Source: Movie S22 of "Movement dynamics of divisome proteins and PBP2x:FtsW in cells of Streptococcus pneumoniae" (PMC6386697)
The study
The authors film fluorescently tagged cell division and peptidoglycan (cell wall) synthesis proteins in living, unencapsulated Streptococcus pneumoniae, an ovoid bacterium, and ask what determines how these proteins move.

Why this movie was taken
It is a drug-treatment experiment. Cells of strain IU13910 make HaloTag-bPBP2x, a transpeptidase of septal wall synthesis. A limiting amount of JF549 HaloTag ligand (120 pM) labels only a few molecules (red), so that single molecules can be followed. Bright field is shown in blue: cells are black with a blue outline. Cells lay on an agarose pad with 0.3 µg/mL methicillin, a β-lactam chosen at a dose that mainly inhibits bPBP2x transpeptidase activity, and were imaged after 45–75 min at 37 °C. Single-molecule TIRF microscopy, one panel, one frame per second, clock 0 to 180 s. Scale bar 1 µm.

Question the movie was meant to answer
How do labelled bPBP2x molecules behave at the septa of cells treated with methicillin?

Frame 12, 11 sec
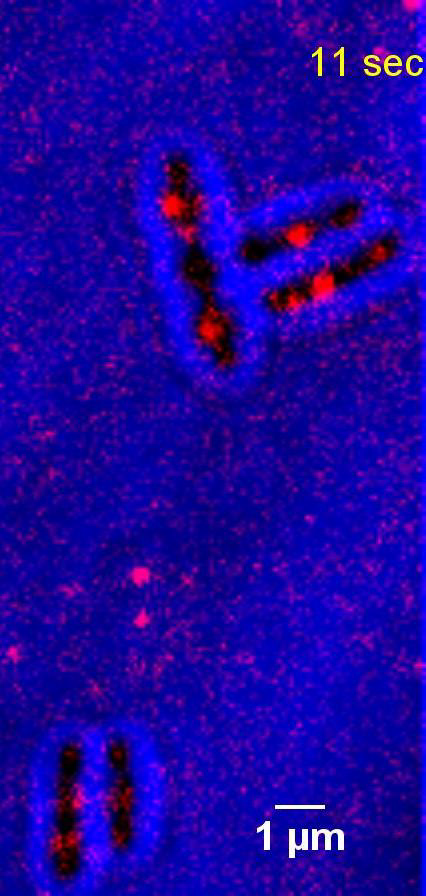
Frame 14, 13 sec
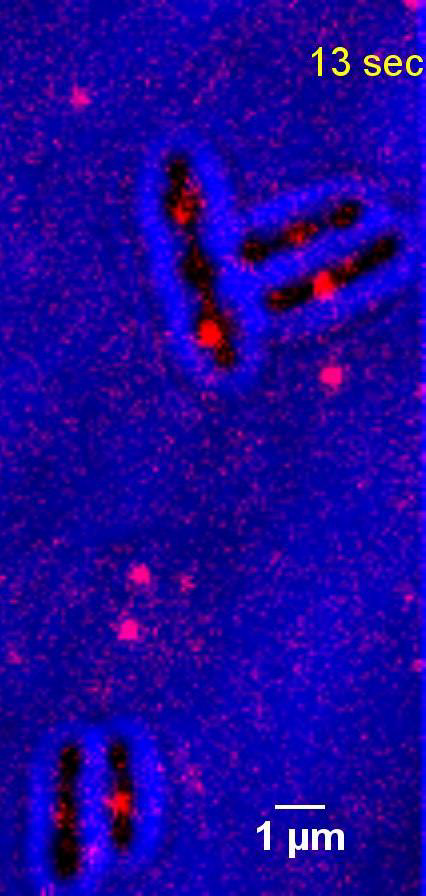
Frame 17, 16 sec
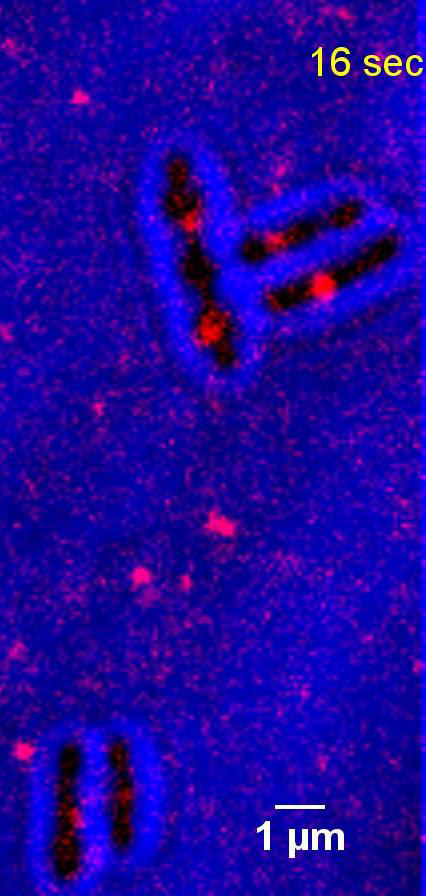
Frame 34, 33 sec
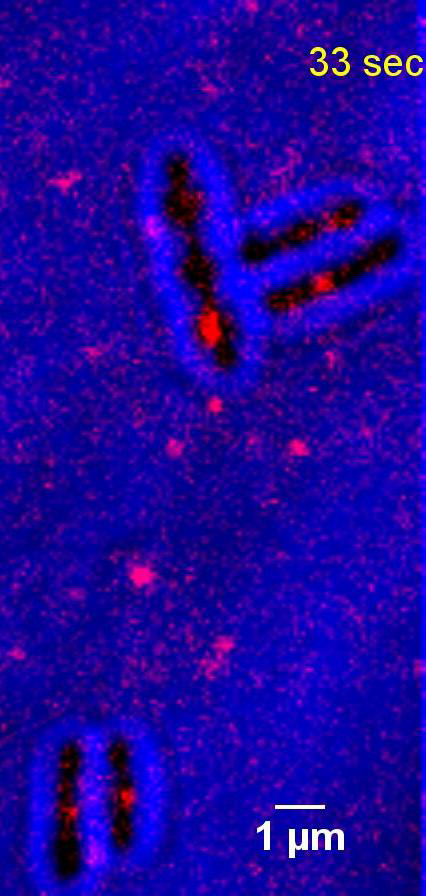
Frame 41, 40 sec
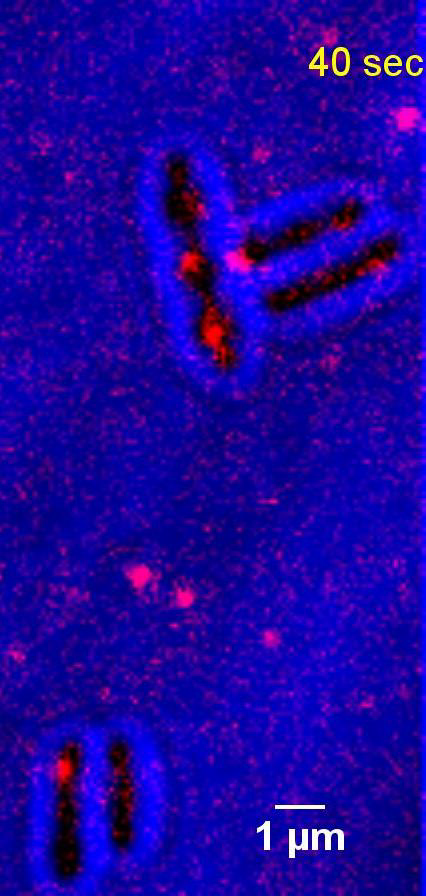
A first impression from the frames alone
Labelled bPBP2x keeps reappearing at two roughly symmetric places, about 0.9-1 µm either side of midcell. The notes treat most off-midcell signal in this cell as a diffusing pool. Across the sheets, the far-side signal falls at nearly the same place (about 1 µm from midcell) at 5, 10, 41-42, 61, 130 and 138 s, and slightly further out at 154 and 169 s. The chain-facing signal clusters about 0.9 µm from midcell at 42, 56, 66, 130, 138, 141 and 149 s. At 130 and 138 s both flanks and midcell are occupied together. Free diffusion would spread such visits along the cell. In pneumococcus, division machinery is known to move from the mature septum to the equators of future daughters. These may therefore be preferred binding zones at new equators, loaded while the old septum is stalled. The sites lie near the ends of the dark cell body, so polar curvature or pile-up of diffusing molecules is a real alternative. This is my reading of selected frames by eye, not a full localisation map.

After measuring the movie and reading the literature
Enzyme's two flanking sites: weak, mostly expected
In one drug-treated pneumococcus, single molecules of a wall-building enzyme do appear on both sides of the division site, but counted over all frames they show no preferred pair of places there; a neighbouring cell shows such a place on one side, as expected from the known move of this enzyme to the next division sites.

The claim needs three tests. The first, a map of all localisations against uniform scatter, came out against it in the named cell. The other two, a FtsZ or MapZ marker and a matched untreated cell, cannot be run on this material.

Pneumococci divide at an equatorial ring, and the machinery later moves to the equators of the daughters. The first reader saw labelled bPBP2x return to two places flanking midcell in one elongated methicillin-treated cell. The sightings are real: all 13 checked frames have a spot at the stated flank, although at 138 s only one flank is occupied. The preference is not shown. Counting each visit once, neither flank differs from uniform in any of 18 tests (lowest p=0.15), and flank stays are not longer than others (p=0.21). The far side does hold two stays of 9-11 s near +1.0 µm, which make most of its peak. The chain side has no long stay and lies near an off-centre cell end. The symmetric pair is therefore probably a product of choosing frames.

Across five cells, one other pair-type cell passes on one side. In the lower-left cell 12 of 14 visits fall in one window near +0.75 µm (p=0.002); its other flank does not pass. If returns within 15 s are merged as one blinking molecule, p becomes 0.056. The upper cell fails on both sides and the lower-right has too few spots. The chain clusters on one side, but at the middles of bulges that may be separate bodies.

The source paper gives an ordinary reading. Fig. 9 stage III draws bPBP2x at the septum and both equators, and notes diffusion. Fig. 7A and untreated Movie S15 show one such cell, with bands nearly 0.6 µm from the septum. Fig. S27C uses this same field; its summation of the target shows midcell only. FtsZ bands in methicillin Movie S21 are 0.5 µm apart, which does not match 0.9-1 µm.

What is seen: off-midcell visits, two long stays in the target, and one clustered flank in one other cell. What is inferred: that these are daughter equators. What is untested: any role of methicillin, whether the molecules were drug-bound, and recruitment before the septum finishes. The closest paper opened is the source itself; PMC12214887 repeats the equatorial localisation and the slowing by methicillin. What remains new is small: one treated cell with a repeatedly used flank site.

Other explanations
1) Uniform diffusion plus choice of frames. For: fits all 18 target tests. Against: a simulated diffuser with D=0.03 µm²/s stays within 0.4 µm for 11 s in 1.7% of runs, but with D=0.01 in 24% and D=0.003 in 79%, so a slow diffuser is not excluded. About 0.55 for the target overall; 0.8 for its chain side.
2) Pile-up or curvature at the pole. For: the septum is off-centre and chain-side sites are 0.3-0.4 µm from the dark end. Against: far-side sites are about 0.6 µm inside the end and counts fall to zero beyond 1.3. About 0.05; 0.15 for the chain side.
3) One blinking or stuck molecule counted as several visits. For: merging returns within 15 s raises the lower-left p to 0.056; a fixed spot also sits in open agarose. Against: returns at 10, 74-84 and 123-158 s are far apart. About 0.2 for the lower-left cluster.
4) Methicillin holds inactive bPBP2x at these sites. Neither supported nor excluded.

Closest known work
PMC6386697 (opened): nearest. Same protein at septum and daughter equators, untreated, plus diffusion. Left as new: only that, under methicillin, single molecules stop at a flank in 1 of 5 cells by visit test (lower left), with two long stays in the target.
PMC12214887 (opened, passages): PBP2x and FtsW at mature and equatorial rings, late relocation, diffusive background; PBP2x velocity drastically reduced at 0.3 µg/mL methicillin. No flanking sites under drug in the passages read.
PMC10994846 (not opened, abstract): S. aureus FtsW/PBP1; other organism.

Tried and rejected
Target: scan test in 18 combinations (all p at least 0.15), KS against uniform (p=0.36-0.88), localisation-weighted scan (p=0.25 and 0.74), dwell comparison (p=0.21). Lower-left - side: p=0.31-0.44 at the main setting, once p=0.037 of 9 settings. Upper cell: not significant; lower-right: too few. S16 and S20: molecules too few, mostly on mature septa. S17: spots found, but outlines too poor to assign flanks. S21: FtsZ bands at y=10, 35, 60, about 0.5 µm apart, not at 0.9-1 µm; no outlines and the crop cuts the column, so no match. The first S21 view was sliced wrongly and redone.

